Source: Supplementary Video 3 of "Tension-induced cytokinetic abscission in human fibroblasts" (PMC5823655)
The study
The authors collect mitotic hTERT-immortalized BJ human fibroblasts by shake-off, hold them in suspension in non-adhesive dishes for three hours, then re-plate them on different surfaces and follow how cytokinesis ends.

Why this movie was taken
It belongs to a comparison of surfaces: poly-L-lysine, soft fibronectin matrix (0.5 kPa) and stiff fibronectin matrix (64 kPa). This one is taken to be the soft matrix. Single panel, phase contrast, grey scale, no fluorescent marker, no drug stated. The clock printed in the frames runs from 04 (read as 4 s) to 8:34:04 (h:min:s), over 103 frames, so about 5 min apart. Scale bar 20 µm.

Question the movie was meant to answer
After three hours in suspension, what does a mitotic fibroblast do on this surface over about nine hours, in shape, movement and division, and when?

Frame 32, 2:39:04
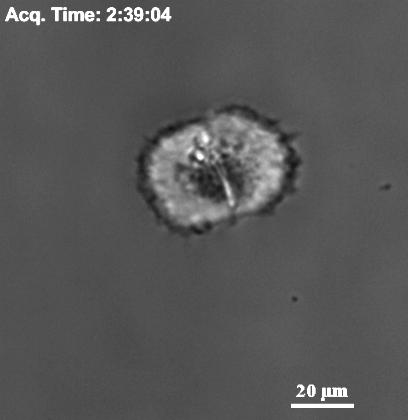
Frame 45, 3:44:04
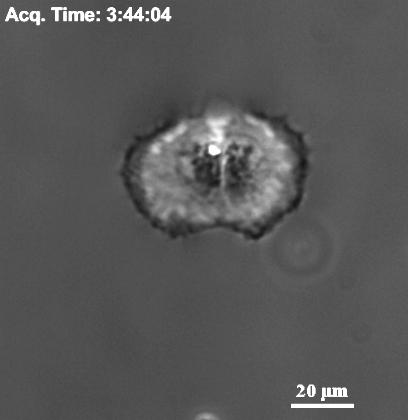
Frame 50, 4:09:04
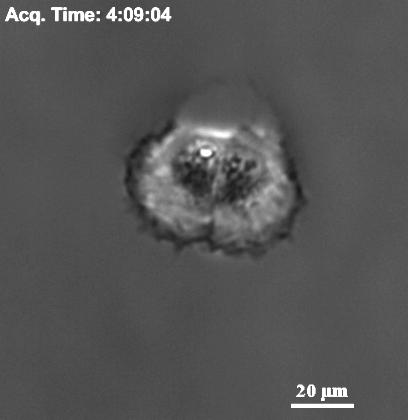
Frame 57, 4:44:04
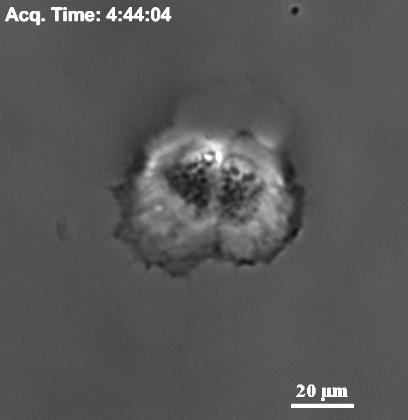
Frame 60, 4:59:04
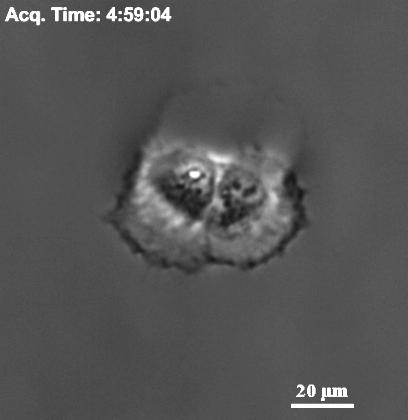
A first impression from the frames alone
The fan starts exactly where the two daughters meet, after a bright wedge forms in the seam. Seen: a pale bump interrupts the spiky margin at this seam end from about 2:54. A phase-bright wedge joins the refractile body to the margin by 3:39, and the smooth bulge emerges beyond it before becoming the fan. Established: cortical blebs in dividing cells commonly form at the poles, and epithelial cells can direct secretion to the midbody region to start a lumen. Inference: fluid or membrane could have been delivered into the cleft between daughters stalled in cytokinesis and vented outward, or the cortex could be locally weak at the old cleavage plane. This ties the fan to unfinished division rather than to ordinary spreading. It is one event, so chance placement is possible.

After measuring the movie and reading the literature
Giant clear fan starts between two unseparated cells
In one pair of fibroblasts that has not finished dividing, a bright gap opens at one end of the line between the daughters, and a smooth, nearly invisible fan grows from that point to about 70 µm across; this was seen once, and the film cannot show whether it is a thin membrane sheet, a blister or something in the soft surface.

This is one fan, in one of three spreading pairs, at one of that pair's two seam ends. The tests that would establish cause (repeats on soft matrix, single cells on it, a membrane marker, a dye in the medium) cannot be run on these files.

The first reader's observation holds, with one change of timing. When the margin is unwrapped by angle, the dark spiky border is interrupted at both ends of the seam between the daughters, in most frames from about 1:39 to 3:50; a furrow notch is visible by eye earlier still. The pale bump from 2:54 arises inside the upper gap. Between about 3:09 and 3:44 the stretch between granule and margin brightens about threefold, from 34 to 103 grey levels above background, while the lower seam end does not. That zone had been at 43-52 earlier, so the baseline is not flat. The bulge emerges directly beyond the wedge.

What follows limits the explanation. The rim creeps outward about 7 µm in half an hour (the exact start depends on the filter) and has stopped by about 4:04. It then stays in place while the cell body retreats some 35 µm, so the fan lengthens mainly because the cells leave it. It also widens to about 72 µm, which retreat alone does not explain. This is slower and more persistent than an ordinary bleb, and unlike a leading fan that pulls a cell forward. A thin film held at a fixed rim fits best, but phase contrast cannot separate a membrane sheet from a blister or a change in the soft surface.

The other movies divide the finding in two. On fibronectin-coated plastic and on stiff matrix, one pair each, the daughters also open a bright concave edge or lens at a seam end as they part (by eye). The wedge is therefore probably the ordinary start of separation and needs no delivered fluid. The fan appears in neither film, nor in the poly-L-lysine field.

The link to unfinished division is supported as a matter of place only. The lower seam end had the same weak margin and made no fan, so a weak margin is not sufficient. Venting is not supported. Chance placement, about one in nine by angle, is not excluded.

Figure 3A uses this cell, but its last panel is cropped at the bright edge and by eye matches about 8:05, not 6 h. The text read speaks only of slower migration and abscission on soft matrix. Nine searches found traction-driven separation, epithelial lumen targeting and stable blebs, but no fan of this kind (papers opened).

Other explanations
1. Large blister or stable bleb at a weak furrow cortex (about 0.25). For: round smooth outline, contrast near that of the medium, no spikes, lateral widening. Against: 0.2 µm/min, far slower than ordinary blebs (established knowledge); rim fixed over 4 h while the body moves; no retraction; daughters stay active.
2. Soft-surface effect such as coat peeling, gel dimple or exuded film (about 0.15). For: only on the soft gel, fixed rim, round, low contrast. Against: outline shifts as the pair pivots and starts at the cell margin.
3. Fluid or membrane delivered into the cleft and vented outward (about 0.05). For: the wedge comes first, beside the granules. Against: similar bright openings in s002 and s005 come without a fan; the paper finds midbody proteins gone by this stage; no marker.
Chance placement is a separate question: two seam ends at +/-10 deg each cover about 11% of the margin (my arithmetic), weakened by the earlier gap but not excluded with one event.
A pure imaging halo is unlikely for the fan as a whole, because a separate rim lies up to 46 µm from the body through about 50 frames.

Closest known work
Nearest opened: PMC5823655 (source, passages): same movie; daughters pull apart by traction after the midbody is lost. Left as new: the fan at one seam end of one cell.
PMC9730121 (passages opened): review of traction by respreading daughters on compliant silicone and traction-driven abscission; same mechanics of parting; no fan in the passages read.
PMC4976216 (passages opened): Rab11/FIP5 delivery to the midbody starts a lumen in MDCK cells; similar site, but epithelial, with a midbody and a closed lumen.
PMC4328143 (abstract only, not opened): stable balloon-like blebs in zebrafish progenitors; round and persistent, but fast migrating cells.
PMC5039689 (abstract only, not opened): rigidity-dependent fan-shaped keratocytes; there the fan leads, here the body moves away from it.

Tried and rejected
Automatic circle fit: locked on to shading, discarded. Rim detection with a wide window after frame 58: picked up interior shading, replaced by a narrow window, which in turn does not follow the early rise. Secretion or venting: the wedge is not specific, since s002 and s005 show bright seam-end openings without a fan. Poly-L-lysine field: small blebs or attached bodies, no large smooth fan; a weak control because the cells do not spread, resolution is lower and only part of the field was enlarged. Particles over the fan (frames 71, 85) appear in one frame each and say nothing about its height.

